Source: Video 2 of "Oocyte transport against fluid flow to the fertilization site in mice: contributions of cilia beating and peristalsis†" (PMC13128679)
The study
The author exposes the ovary and oviduct of living, anaesthetised female ICR mice, 10-11 h after hCG (around ovulation), in a chamber of circulating buffer at 37°C. Cumulus-oocyte complexes (COCs) are introduced and filmed through the tissue, to test what fluid flow, cilia beating and muscle contractions (peristalsis) each do in moving the COC.

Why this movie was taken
It is a closer view of the fimbria, part of the basic description of COC behaviour. It is cited with the untreated oviducts; no inhibitor is mentioned for this clip. The COC comes from another female, was fixed in glutaraldehyde and stained with hematoxylin, so it is dark and visible through the oviduct wall. It was delivered by a glass capillary through a slit in the bursa membrane. Single colour view, no fluorescence. Labels in the early frames mark the ovary, the COC and the fimbria. The label "1× speed" means real-time playback; no clock or scale bar is visible in the frames seen.

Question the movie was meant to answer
What happens to a COC, in position and in shape, when it is placed at the fimbria, and how quickly?

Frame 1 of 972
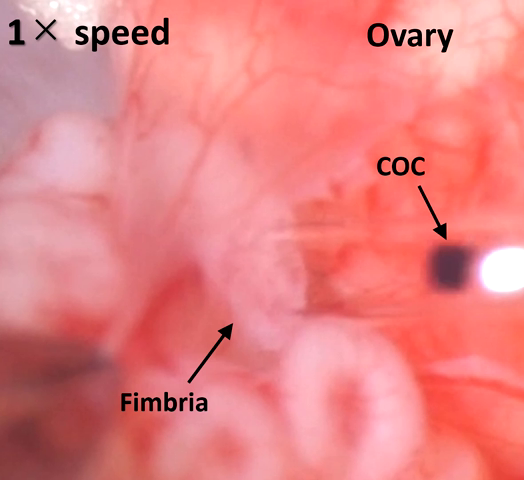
The mouse fimbria, the frilled funnel end of the oviduct, lies against the ovary inside the bursa, ready to collect ovulated eggs. Here its pale, folded lip faces the ovary, with coils of oviduct beside it and blood vessels running through the surrounding tissue. From other work, multiciliated cells on the fimbrial folds beat toward the opening (the ostium), and their tips grip the sticky, hyaluronan-rich matrix that cumulus cells build around the oocyte. Smooth muscle in the wall can also squeeze or reposition the tube, and fluid may flow along it. The experiment asks what these forces do to a COC's position and shape. Cilia are far too small to resolve here, so their action must be inferred from how the COC moves.

The COC is fixed, so it cannot move or reshape itself; any displacement must come from the host tissue, fluid or delivery. Fixation may also alter its stickiness and stiffness.

Pickup has not begun: the dark, compact COC sits on the ovarian side, clear of the fimbria. It is probably still inside the capillary, whose walls appear as faint parallel lines reaching toward the fimbria, with the bright body behind it perhaps an air bubble. Its first movement could therefore simply be ejection.

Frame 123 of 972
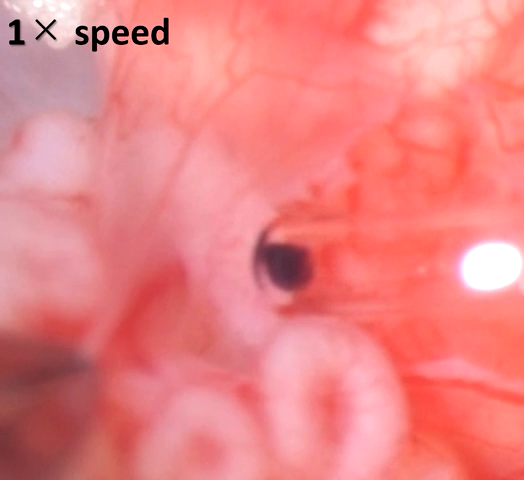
The COC has been delivered to the fimbria and now rests against its lip, but nothing yet shows that the cilia have deformed it. The opening through frame 91 is a held still, so the COC's stillness there says nothing about the tissue. Once the film runs, the COC is at the lip by frame 95, only about four frames later, having followed the line of the parallel glass walls. Ejected fluid probably carried it. The whole field jumps in the same frames and a cut cannot be excluded, so this speed should not be credited to cilia.

From about frame 103 a thin dark crescent appears between the COC and the lip, lying along the bright curved mouth of the glass. It fades by 111 and is strong again by 123 while the compact body hardly changes. A stretched matrix would not come and go like this, so refraction in the glass is the likelier reading. Ciliary tips may already be gripping the cumulus matrix, but the COC is still inside the capillary mouth, and it has not visibly entered the ostium.

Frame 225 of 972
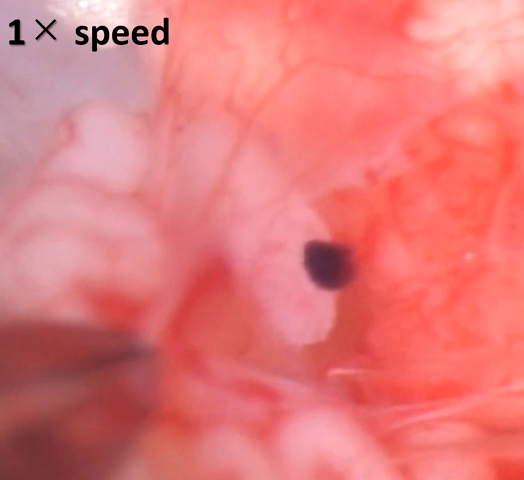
The COC is now held by the fimbria itself: the capillary pulls away by frame 208, yet the COC stays on the lip instead of drifting off or following the glass. When the field then shifts, the COC and lip move together, keeping the same spacing, which supports adhesion. Ciliary tips gripping the cumulus matrix are the probable anchor, implying that fixation left enough stickiness for capture, although simple lodging against the folds is possible.

While the glass still overlaps the COC, its edge changes the COC's outline and makes it appear split, so those shapes are refraction. With the glass gone, the COC is a single compact body with a slightly flattened, angular fimbrial side, and about two fifths of it overhangs the rim toward the ovary.

It shows no clear travel along the lip since release, so attachment precedes visible transport here. The neighbouring coil shifted aside as the capillary withdrew, so that movement is probably mechanical rather than peristalsis.

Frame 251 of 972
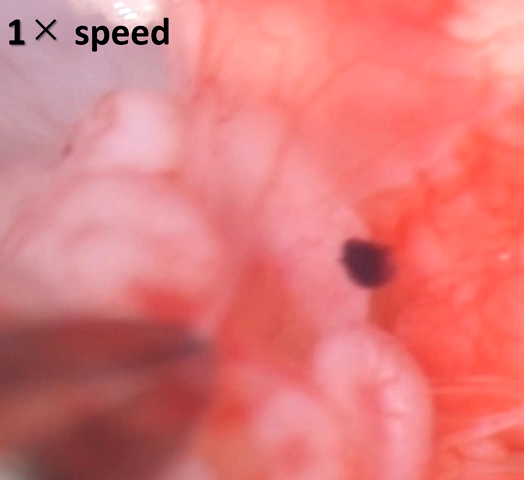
The COC stays anchored while the neighbouring tissue moves, which strengthens the case that the fimbria itself holds it. The nearby oviduct coil swings toward the fimbria and covers its free tip by frame 242, then nearly stops. The coil keeps roughly the same calibre, with no visible travelling constriction, so this is probably elastic recoil as the last of the capillary leaves, or handling of the tissue, rather than peristalsis. The COC does not go with it: it keeps its place on the lip as the whole field drifts.

There is still no clear transport along the fimbria or entry into the ostium. By frames 247-251 the flattened fimbrial side of the COC carries a small, blunt point, now without glass in front of it. Cilia pulling on a patch of gripped cumulus matrix could draw out such a point, but a slight rotation of an irregular fixed COC, or the softer focus, could give the same outline, so deformation remains tentative.

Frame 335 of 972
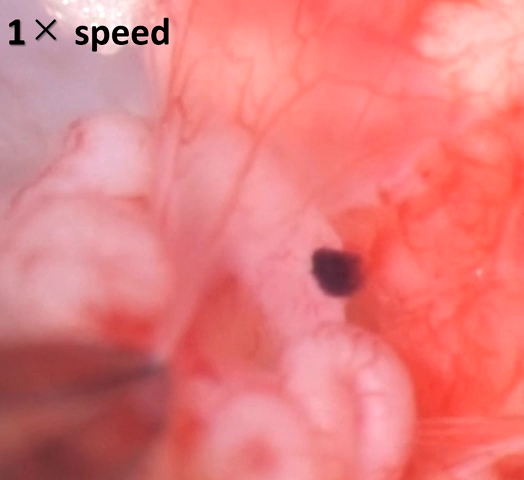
The fimbria continues to hold the COC at one spot, with no measurable transport toward the ostium. The COC keeps almost the same distance from the edge of the lip and the coil below it while the whole view drifts and changes focus. Around frame 279 the tissue blurs and the coil briefly moves nearer the COC, then returns. With no travelling constriction, breathing or handling explains this better than peristalsis.

Cilia are probably beating against the gripped matrix throughout, but here their pull is either balanced by adhesion or too weak to move a fixed, perhaps stiffened, COC. In other work, pickup requires both adhesion strong enough to hold the COC and attachments that release as it advances, so a stationary phase is plausible.

The fimbrial side looks pointed at frame 265 but squarer, with a sharp corner, by frame 335. Both views are fairly sharp, so blur alone is a poor explanation. Local pulling by cilia is possible, as is slight rotation, and there is still no clear elongation.

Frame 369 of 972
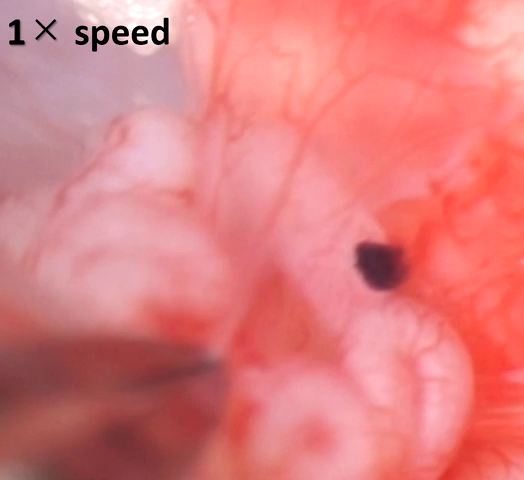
The fimbria still holds the COC without carrying it toward the ostium. The COC overlaps the edge of the lip by about the same amount at frames 335 and 369 and keeps its place relative to the nearby vessels, so its shift belongs to the whole tissue.

The oviduct coil below moves separately: it rides up toward the COC by frame 352, backs away by 358, then closes the gap again by 369. Its calibre stays similar and no constriction travels along it, so a recurrent body movement such as breathing, or slight handling, is more likely than peristalsis. The COC is not dislodged, which again fits a firm hold, probably by ciliary tips on the cumulus matrix.

The squared corner on the fimbrial side survives these shifts in focus, so it is probably real. It could be matrix held under ciliary tension or simply the fixed COC's own irregular outline; without progressive elongation, the frames cannot decide.

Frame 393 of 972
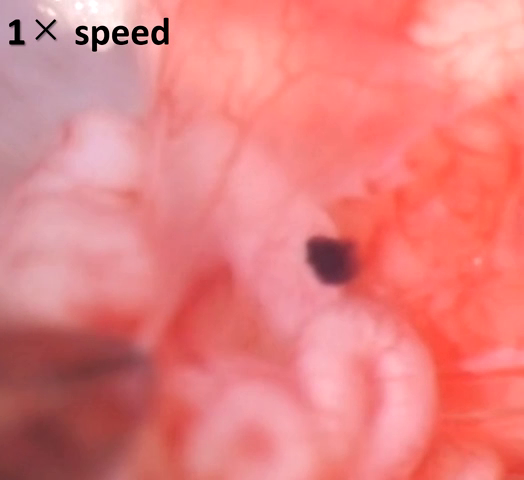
The fimbria still holds the COC at the same site, and pickup remains stalled. The lip itself swings slightly: around frame 381 it sits closer to the dark pointed object beside it, probably an instrument tip, and by 393 it has moved away again. The COC rides with the lip throughout, and its overlap with the rim hardly changes. That carried motion fits adhesion to the fimbrial surface, probably through ciliary tips on the cumulus matrix, though lodging in the folds would also carry it along.

The coil below shifts outward from the COC until about frame 381, then partly returns, with similar calibre and no constriction travelling along it. Its to-and-fro resembles the earlier movements, so breathing or tension from handling remains likelier than peristalsis.

The squared corner persists on the fimbrial side without growing. If cilia are pulling there, they produce no measurable stretching or advance over this short interval.

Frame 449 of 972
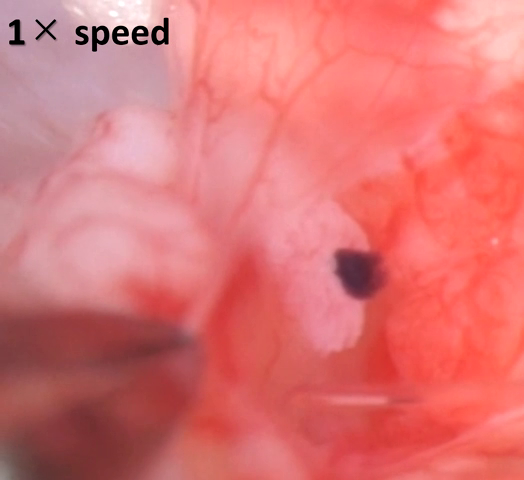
The fimbria keeps its grip on the COC through a direct mechanical test. The glass capillary returns by frame 412, passes over the COC at 421 (the split outline is refraction through the glass), and the oviduct coil is displaced out of view by 440. This movement is imposed by the instrument, not by peristalsis. The COC is neither swept away nor dragged along with the glass, which favours adhesion of its cumulus matrix to the ciliated surface over loose lodging.

With the coil gone, the fimbria's free end is exposed as a soft, finely frilled flap, its folds providing the broad surface on which multiciliated cells would act. The COC sits on the ovary-facing rim, short of the frilled tip. The flap and COC shift slightly together relative to the vessels, probably because the flap has been released or tugged, so this is not transport across its surface.

The sharp fimbrial corner remains with no clear lengthening, and the COC has not visibly advanced along the rim or entered the ostium.

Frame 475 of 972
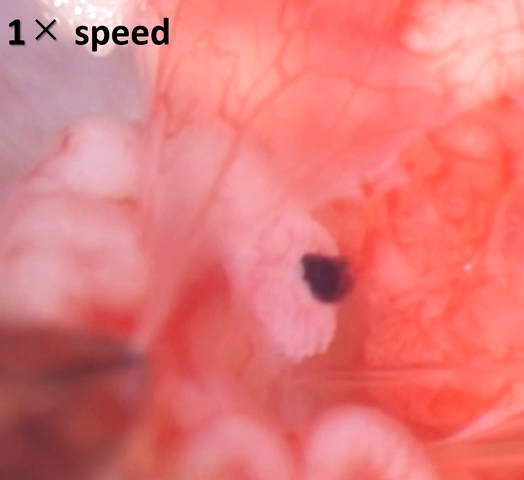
The fimbria keeps its hold, and the COC may be starting to shift inward from the rim. The part hanging over the ovary-facing edge falls from about a third of the COC to about a quarter between frames 449 and 475, while the distance to the frilled tip stays nearly the same. Any movement is therefore across the rim toward the centre of the flap, not along it. Ciliary tips pulling the gripped matrix inward would do this, but the flap was freed when the glass pushed the coil away, and a slight turn toward the viewer would look the same.

The COC stays put as the capillary's outline fades and two oviduct coils move back in below the flap by frames 471-475. The coils show no travelling constriction, so they are probably recoiling or being repositioned.

When focus returns, fine ridges show running to the scalloped edge of the fimbria. In other work, multiciliated cells form the majority of the fimbrial epithelium (PMC11639810). The angular fimbrial side of the COC looks much as before, without measurable stretching.

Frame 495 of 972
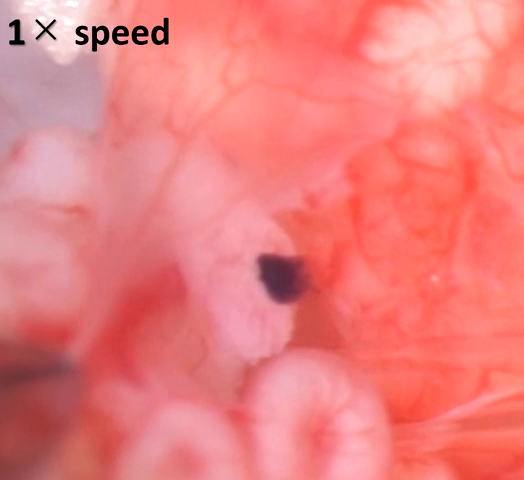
The fimbria still holds the COC, and the overhang on the ovarian side keeps shrinking slightly. At frame 495 somewhat less of the COC projects past the rim than at 475, while its spacing from the frilled tip is unchanged, so a slow shift inward across the rim continues. The change is small: ciliary tips drawing in the gripped cumulus matrix would explain it, as would a slight turning of the flap.

The main movement is in the oviduct: a coil rises toward the fimbria, mostly by frame 488, then creeps up to its scalloped tip by 495. Fine radial lines show in the coil as it comes into view, probably wall vessels or folds, but no constriction travels along it. Return toward its place before the capillary displaced it favours elastic recoil or repositioning over peristalsis.

The COC's fimbrial edge stays sharp-cornered, while its ovarian side looks ragged, with a faint dark wisp beyond it in the last frames. This could be trailing cumulus matrix or merely background tissue. The compact body has not lengthened, so stretching by cilia is still unproven.

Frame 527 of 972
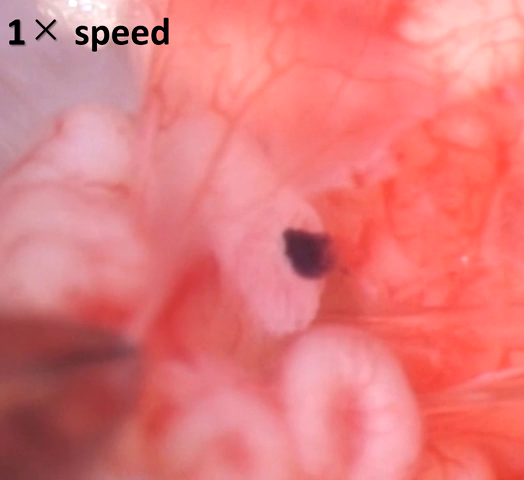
The fimbria is drawing the COC in across its rim: the part overhanging toward the ovary roughly halves between frames 495 and 527. Its distance from the frilled tip hardly changes, so the shift is inward from the edge, not along it. Cilia sweeping the gripped cumulus matrix toward the ostium would pull in this direction, although the rim spreading or turning around the COC could add to it.

The supporting tissue is also moving: the probable instrument tip and the membrane beside it move closer to the ovary, as if tension on the tissue were easing through handling, and the grip survives it.

The oviduct coil rides over the frilled tip around frame 500, draws clear by 511, and comes back close to it by 527. Its calibre is steady, with no travelling constriction. The field has defocused about every 37 frames, including near 503, a rhythm that fits breathing better than peristalsis.

The COC's sharp fimbrial corner persists without lengthening. A faint dark speck remains on its ovarian side and could be trailing matrix or background.

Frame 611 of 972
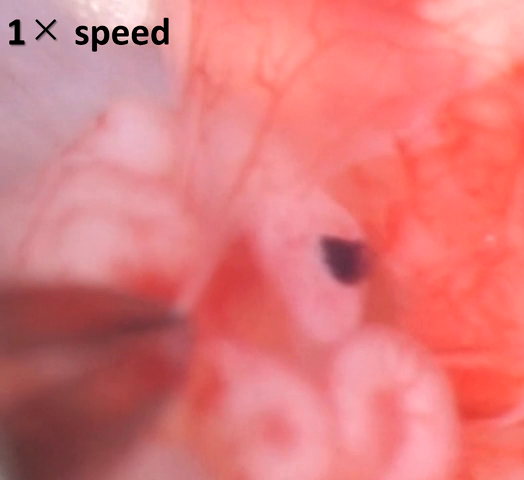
The fimbria has brought the COC fully onto its surface: the last overhang beyond the ovary-facing rim goes between frames 527 and about 569. The exposed dark area has also begun to fall, by nearly a tenth from its earlier steady value. In the sharp views from 555 to 597 the COC keeps nearly the same spacing from the frilled tip, so it is moving inward across the rim. Cilia sweeping gripped cumulus matrix toward the ostium are the probable motor, though the rim may also be spreading round the COC or turning toward the viewer.

The fimbrial corner looks more pointed, and a second, smaller projection appears beside it from about 569. Ciliary tips tugging separate patches of matrix could make these points, or folds may be starting to overlap that side. The wedge-like outline at 611 is weaker evidence because the tissue is defocused.

The fimbria and COC come closer to the instrument tip at 541, move away, and approach again by 611, and the coil swings without a travelling constriction. These bouts fall in the regular rhythm of defocus, so breathing is likelier than handling alone.

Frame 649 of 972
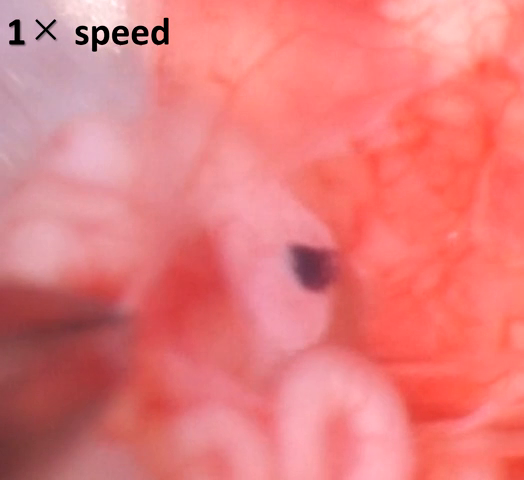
The fimbria continues to take the COC in slowly. Hardly any of it projects beyond the ovary-facing rim now, and the exposed dark area shrinks a little further, to about an eighth below its steady value. A thin pale, smoky margin edges the fimbrial side in the sharp views from 624 to 643, as expected if folds are beginning to cover stained matrix there. The distance to the frilled tip is unchanged. Ciliary pull on the matrix remains the likeliest cause, with folding or turning of the flap as the alternative.

The coil drops away from the frilled tip by frame 624 and stays clear through 643, then lies against the tip again at 649. Its return again comes with defocus and no travelling constriction, implying that the tissue moves in depth as a whole with breathing, although the widening gap between flap and instrument tip shows that slower slackening or handling may contribute.

The sharp views show a pointed corner and a notched edge on the COC's fimbrial side. The wedge outline seen at 611 gives way to this notched shape in focus and partly returns with blur at 649, so it was mostly defocus.

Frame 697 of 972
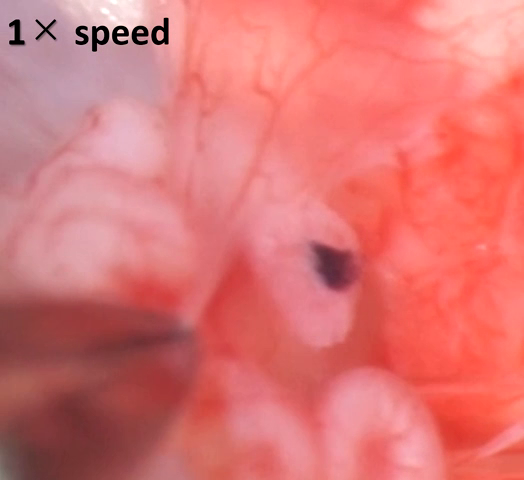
The fimbria now surrounds the COC on every visible side, and entry is progressing. A narrow strip of rim, about an eighth of a COC width, now separates the COC from the ovary. The exposed dark area has dropped to about three quarters of its steady value, and the smoky margin on the fimbrial side is broader. These changes persist in sharp views, so blur cannot explain them. Ciliary sweeping of the gripped matrix inward is the likeliest cause, while the rim may also be spreading round the COC.

The fimbrial corner ends as a sharper point, with a concave edge running to a second corner. Cilia pulling separate patches of matrix could draw out two points, but folds covering the edge of an undeformed COC would give the same outline.

The coil draws away from the frilled tip by 673, returns near it at 681, and retreats by 697, with no travelling constriction, again suggesting breathing. Meanwhile the instrument tip and attached membrane close in on the fimbria, probably through handling or changing tension. The COC keeps its spacing from the frilled tip through both.

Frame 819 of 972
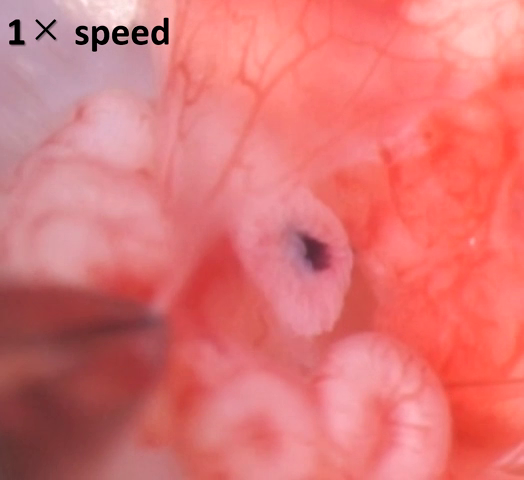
The fimbria takes the COC in faster now. The exposed dark area falls from about three quarters to less than half of its steady value, and rim tissue about half a COC width wide now lies between it and the ovary. The pale, smoky veil on its fimbrial side broadens over the same interval. All this persists in the sharp views, so it is not blur. The likeliest reading is that the leading part has slipped under the folds into the ostium and is seen through pale mucosa, while the rest waits outside. Thinning of stained matrix as it is pulled in could add to the veil.

Fine ridges radiate around the COC, suggesting that it now sits over the ostium itself. The angular corners may be folds overlapping it.

Cilia sweeping gripped matrix inward would explain this steady entry; in mice nothing else is known to substitute for ciliary motion in picking up oocytes (PMC11639810). The flap spreading or turning could still contribute to the widening strip of rim. The coils swing and defocus repeatedly without a travelling constriction, fitting breathing, while the COC's inward shift does not reverse with them.

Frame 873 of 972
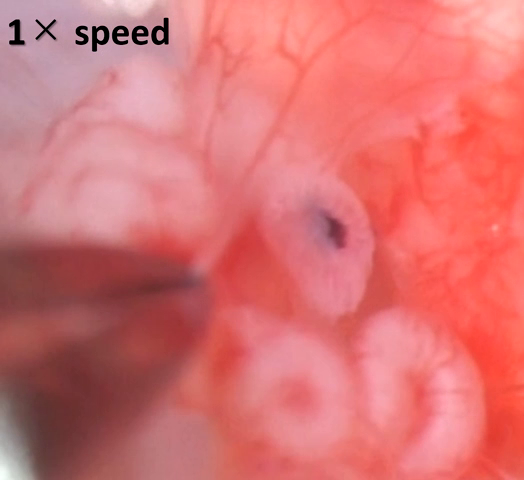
The fimbria continues to draw the COC in, and less of it now remains outside. The exposed dark part, still broad and wedge-shaped at 819, narrows gradually to a small slanted sliver by 873, while its ovarian side pulls a little further from the rim. The smoky part persists on the tubal side, as expected if pale folds already cover the leading portion. This narrowing is progressive, although slight defocus at 864-873 may exaggerate the final step.

Ciliary tips gripping the cumulus matrix and sweeping it inward remain the likeliest motor. The narrow shape could mean that the soft matrix is being squeezed through the ostium, or simply that the lips hide more of an undeformed COC; closure of those lips by muscle would look similar.

The coils and instrument tip shift closer to the fimbria, mostly by 864, as the field moves. No constriction travels along the coils, so breathing or handling still explains this better than peristalsis, and the COC's entry continues through it.

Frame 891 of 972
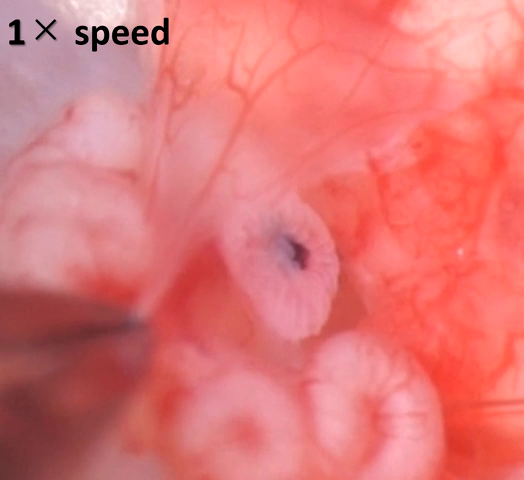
The fimbria is keeping the COC drawn in, and the small exposed part is probably still shrinking. By 891 the mucosa is sharp again, yet the dark area remains a small, angular patch, slightly shorter than at 873. The narrowing was therefore not mainly defocus.

Fine ridges now converge on this patch from all around, which strengthens the view that it lies in the ostium, with the smoky portion beneath pale mucosa. Faint streaks run outward on the tubal side from about 882. They could be stained cumulus matrix in the furrows or simply shadows between folds. Ciliary sweeping along the ridges remains the probable motor, although muscular closure of the lips could also hide the COC.

The instrument tip and coils pull away from the fimbria, mostly from 885 to 891, reversing their earlier approach. The COC stays in place within the fimbria and does not slip back out. The coils show no travelling constriction, so breathing or handling still fits better than peristalsis.

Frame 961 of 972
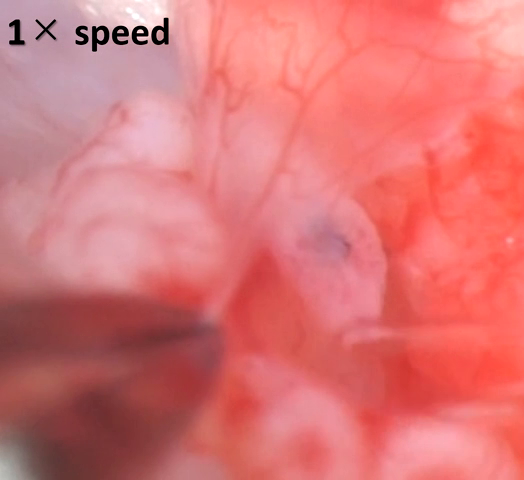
The fimbria has now taken in almost all of the COC. The exposed dark patch shrinks by about half between 891 and 917, changes little to 925, then dwindles to a thin dark arc by 957-961. Slight defocus around 909-915 may exaggerate the first step, but the patch stays small when sharpness returns at 925. A diffuse smoky shadow remains beside the arc on the tubal side, as expected if the stained COC lies beneath pale mucosa. The fimbrial edge is fairly clear at 961, so defocus, stronger at 941-949, cannot explain the loss alone.

Cilia sweeping the gripped cumulus matrix inward remain the likeliest motor. Lip closure could hide the last part too, and the returning glass, near the coil at 949, over the flap by 953-959 and at the frilled tip by 961, may tilt the flap. The coil rides up by 926-938 before that contact, then is pushed away, with no travelling constriction.

At an assumed 30 frames per second, contact to near-complete entry takes roughly half a minute. Any deformation inside is hidden.

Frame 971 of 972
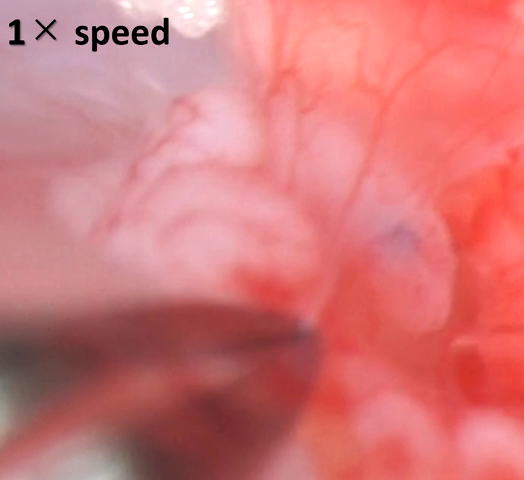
The fimbria keeps the COC almost wholly inside its folds, with no slip back as the clip ends. The glass leaves the frilled tip by frame 963, yet in the sharp views at 963-964 only a small dark remnant shows where the ridges converge, beside the smoky shadow under the mucosa. The loss of exposed COC therefore does not depend on the glass tilting the flap, a possibility I raised at 961. By 971 the remnant looks fainter, but the tissue has shifted and softened, so further entry is uncertain.

The ridges converging on the remnant fit cilia sweeping gripped matrix inward. Their beating is unresolved, though, and muscular closure of the lips could help. The coils again show no travelling constriction.

Overall, the COC adheres at the opening, its visible part narrows, and it sinks beneath the mucosa in roughly half a minute, if playback is 30 frames per second. Its final shape is hidden, and passage onward into the ampulla is not shown.

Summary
The fimbria captures the cumulus-oocyte complex (COC) by adhesion, then draws it inside. In other work, beating ciliary tips grip the cumulus matrix and sweep it toward the ostium, and in mice nothing else is known to substitute for ciliary motion in pickup (PMC11639810). Here cilia are unresolved, and because the COC is fixed, every movement is imposed on it. Times assume 30 frames per second; the first 91 frames are a held still. The COC reaches the lip by frame 95 (3.2 s), probably carried by ejected fluid. It stays when the glass withdraws by frame 208 (7 s), and again when the glass passes over it near frame 421 (14 s). Until about frame 450 (15 s) roughly 35-40% of it overhangs the ovary-facing rim with no consistent advance. The overhang then shrinks steadily and is gone by about 569 (19 s). The exposed dark area falls by a quarter by 697 (23 s), by over half by 819 (27 s), and is nearly gone by 961 (32 s). The coils swing without a travelling constriction, and the tissue defocuses about every 37 frames (1.2 s), which fits breathing better than peristalsis.

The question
The movie answers partly. Position is clearest: the COC sticks to the rim for about 12 s after contact, then moves inward across it over about 17 s, ending as a faint shadow surrounded by ridged mucosa. Contact to near-complete disappearance takes roughly 29 s, if the frame rate is right. Shape is less certain. The exposed part narrows to a wedge and a sliver (819-891), its length-to-width ratio rising from about 1.3 to 1.9, which could be squeezing or simply covering by folds. The early crescent is refraction in the glass, and the later corners could be ciliary pulling, overlapping folds or the COC's own outline. The force is inferred, and passage into the ampulla is not shown here.

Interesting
1. Entry follows a hold of about 12 s and starts slowly, shortly after the glass displaced the coil. Adhesion may need to spread or partly release before cilia can advance the COC, or the flap may simply have been freed and turned. In the study's first movie another COC also sits on the rim of an untreated fimbria for some hundreds of frames. Repeat with fresh and fixed COCs, with hyaluronidase to weaken the matrix, filming the ostium face-on.

2. A fixed COC is still held and taken in. Living cumulus cells therefore seem unnecessary for pickup, and enough matrix stickiness survives glutaraldehyde. I am fairly confident for this one COC. Compare fixed COCs, stripped oocytes and inert beads of similar size.

3. The ridges converge on the COC, and its entry does not reverse as the coils swing. The folds may channel ciliary pull from all sides, with little need for tubal contraction. In the study's other movies a COC already inside the tube still travels without peristalsis, but appears to stay in the same loop when cilia are stopped; neither tests entry at the fimbria, where closure of the lips by muscle remains possible. My confidence is moderate for the geometry, low for the mechanism. High-speed imaging of ciliary beat along the ridges, with muscle relaxed, and the same test in mice with defective cilia would separate these.

